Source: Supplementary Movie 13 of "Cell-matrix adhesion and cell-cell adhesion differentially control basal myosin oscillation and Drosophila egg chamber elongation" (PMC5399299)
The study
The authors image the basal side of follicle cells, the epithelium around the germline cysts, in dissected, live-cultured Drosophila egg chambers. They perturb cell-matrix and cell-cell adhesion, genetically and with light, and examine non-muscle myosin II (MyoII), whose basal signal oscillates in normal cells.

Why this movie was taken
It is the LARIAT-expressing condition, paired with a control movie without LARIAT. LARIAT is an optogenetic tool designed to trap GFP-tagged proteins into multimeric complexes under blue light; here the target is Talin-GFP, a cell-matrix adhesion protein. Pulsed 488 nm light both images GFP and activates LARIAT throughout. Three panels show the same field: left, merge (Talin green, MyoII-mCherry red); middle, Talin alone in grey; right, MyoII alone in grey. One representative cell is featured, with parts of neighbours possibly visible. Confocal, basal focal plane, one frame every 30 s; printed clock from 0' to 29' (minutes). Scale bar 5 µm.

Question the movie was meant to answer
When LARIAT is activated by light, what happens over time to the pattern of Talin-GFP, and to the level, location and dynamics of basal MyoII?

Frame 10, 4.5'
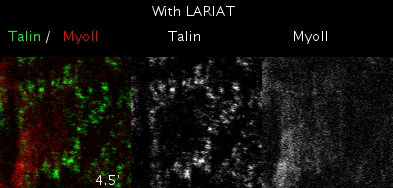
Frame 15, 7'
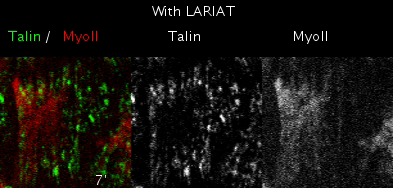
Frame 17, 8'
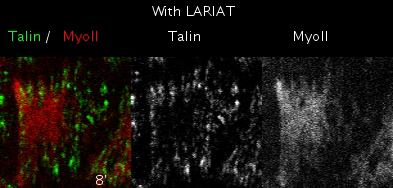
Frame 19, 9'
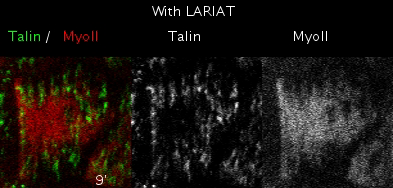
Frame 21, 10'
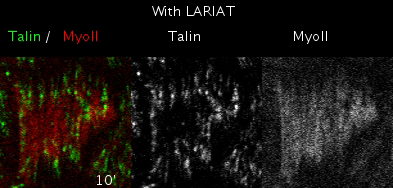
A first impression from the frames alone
The Talin 'focus steps' at 4.5', 13.5' and 22' recur once per cycle, each near a MyoII trough. Seen: Talin becomes shorter, rounder and crisper at about 4.5', 13.5' and 22', and looks more streak-like around 8-10' and 15.5-17'. The notes treated each step as a separate focus change, but they come 8.5-9 min apart, near the MyoII oscillation interval, and all fall when basal MyoII is low or just restarting. Inference: adhesions may round up when bundle tension drops and be drawn into streaks when it returns, or the basal surface may move through the focal plane once per contraction cycle. Either would be cyclic biology. It would also mean that LARIAT coarsening is sampled at a tension-dependent phase, perhaps advancing stepwise in low-tension windows. Manual refocusing when the image dimmed remains a simple alternative.

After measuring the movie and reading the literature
Adhesion "rounding" is probably a focus jump
In one fly egg-chamber movie, adhesion spots suddenly look rounder and crisper at three moments of low myosin, but each time the whole field and both colours change within one frame, so a jump in the imaged plane is more likely than a response to falling tension.

The cause of these steps could not be tested directly: there is no z-stack, focus log or matrix reference. What follows separates what is seen in one field from what is inferred.

Seen: Talin adhesions do turn rounder and crisper within one frame at 4.5', 13.5' and 22' (3 of 3), with spot length ratio falling from about 1.6 to 1.11, 1.33 and 1.27. MyoII is low before each.

Seen, against a tension cycle: the second largest Talin step, at 9.5', is at a MyoII peak. Frame 1, with the most MyoII, also has round spots, and they lengthen while MyoII falls. The three named steps give a phase p of 0.05, but they were selected; adding 9.5' gives 0.12, and the six steps give 0.51. Outside steps, shape and MyoII do not correlate (rho 0.01).

Seen, for an imaging change: at 3 of 3 named steps the darkest quarter of the MyoII panel drops, and these are the three largest drops among 58 intervals. MyoII falls beyond its trend in 16, 15 and 14 of 16 tiles as Talin rounds in 9, 7 and 9 of 9 tiles. At 2 of 3, MyoII structure sharpens too. Neighbours are included although their cycles are offset by about a minute.

Inferred: the imaged plane jumped, by refocusing or slip (about 80%). The paper used one plane about 1 um below the surface, chosen to maximise MyoII.

Against this reading: MyoII did not sharpen at the strongest step; MyoII dimming is unclear at 9.5' (12/16 tiles, z -1.0), so that step may be motion smear instead; blur is mainly along y; and all three two-channel jumps lie in troughs. Refocusing when the image dims could do that, but so could real axial motion of the basal surface, which I leave at 9%.

Other movies: 0 of 5 show a trough-locked series. Isolated field-wide adhesion changes occur in integrin+LARIAT and E-cadherin control, at middle or high MyoII. E-cadherin+LARIAT changes abruptly at 35->36, but its signal then stays low, so loss of the protein is possible.

Supplementary Fig. 11 shows this cell. Its area curve jumps near 4.5' but not at 13.5'; that early jump may partly reflect the plane change. The nearest opened paper, PMC11001887, relates Talin-GFP to basal pulses in amount and timing. I found no one-frame rounding there. I judge the finding an artefact, useful only as a caution.

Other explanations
A. Adhesions round when tension drops and stretch when it returns: about 4%. FOR: 3 of 3 named steps in troughs; streaks return after 29->30 and 47->48 as MyoII rises. AGAINST: both channels and whole field change in one frame; round spots at the highest MyoII (frame 1) and at the 9.5' peak; no correlation outside steps. Tension was not measured.
B. The basal surface itself moves through focus once per cycle: about 9%. FOR: 3 of 3 two-channel steps in troughs, MyoII included; reversals 29->30 and 47->48 brighten MyoII in 16/16 and 14/16 tiles. AGAINST: one-frame jumps on a smooth cycle; the neighbour patch peaks at different frames from the featured cell (frame 3 v 1, 36 v 34); no such series in 5 other movies. Needs a z-stack.
C. Motion smear along y ending at each step: about 6%. FOR: y-only blur; fits 19->20, where MyoII hardly dims. AGAINST: dimming of dark MyoII areas at 3 of 3 named steps, which in-plane smear would not give.
D. Compression, splice or display: about 1%. Header varies by at most 0.001 grey levels and no frame repeats.
E. Stepwise LARIAT coarsening in low-tension windows: under 1%. Rounding is lost within 1-6 frames, and the published area curve lacks three trough-locked steps.

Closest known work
Nearest: PMC11001887 (opened). Same cell type and Talin-GFP marker, followed over time with F-actin; focal adhesions are coordinated with basal actomyosin pulses. It concerns amount and timing during ruffling and spreading; no one-frame rounding in the passages found. What is left as new here is only a caution about plane jumps in this movie, not biology.
PMC5399299 (source, opened): plots this cell, does not mention the steps.
PMC5865161 (opened): same plane choice; abstract argues the oscillation is not controlled by cortical tension; no adhesion-shape result found.
PMC7263567 (opened): integrins anchor and restrain basal fibres; no per-cycle adhesion shape found.
PMC3726642 (opened): in U2OS cells elongated adhesions persist when tension falls 75%; different system.
PMC4759631 (abstract only): basal oscillations and phosphatase.

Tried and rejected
Lagged correlation of anisotropy and sharpness with MyoII: no significant link in this movie (shift p 0.15 and 0.32). Lateral drift: under 0.8 px per axis throughout. Splices or duplicates: none. Constant Talin mean as evidence of conserved protein: dropped, since bleaching was corrected. My own first claim that haze and sharpness behave alike at all steps: narrowed, since MyoII sharpens at 2 of 3 and dimming is unclear at 9.5'. E-cadherin 35->36 as proof of refocusing: not used as proof, because its mean falls 3.6->1.6 and stays low (1.7-2.3), so LARIAT-related loss is not excluded.

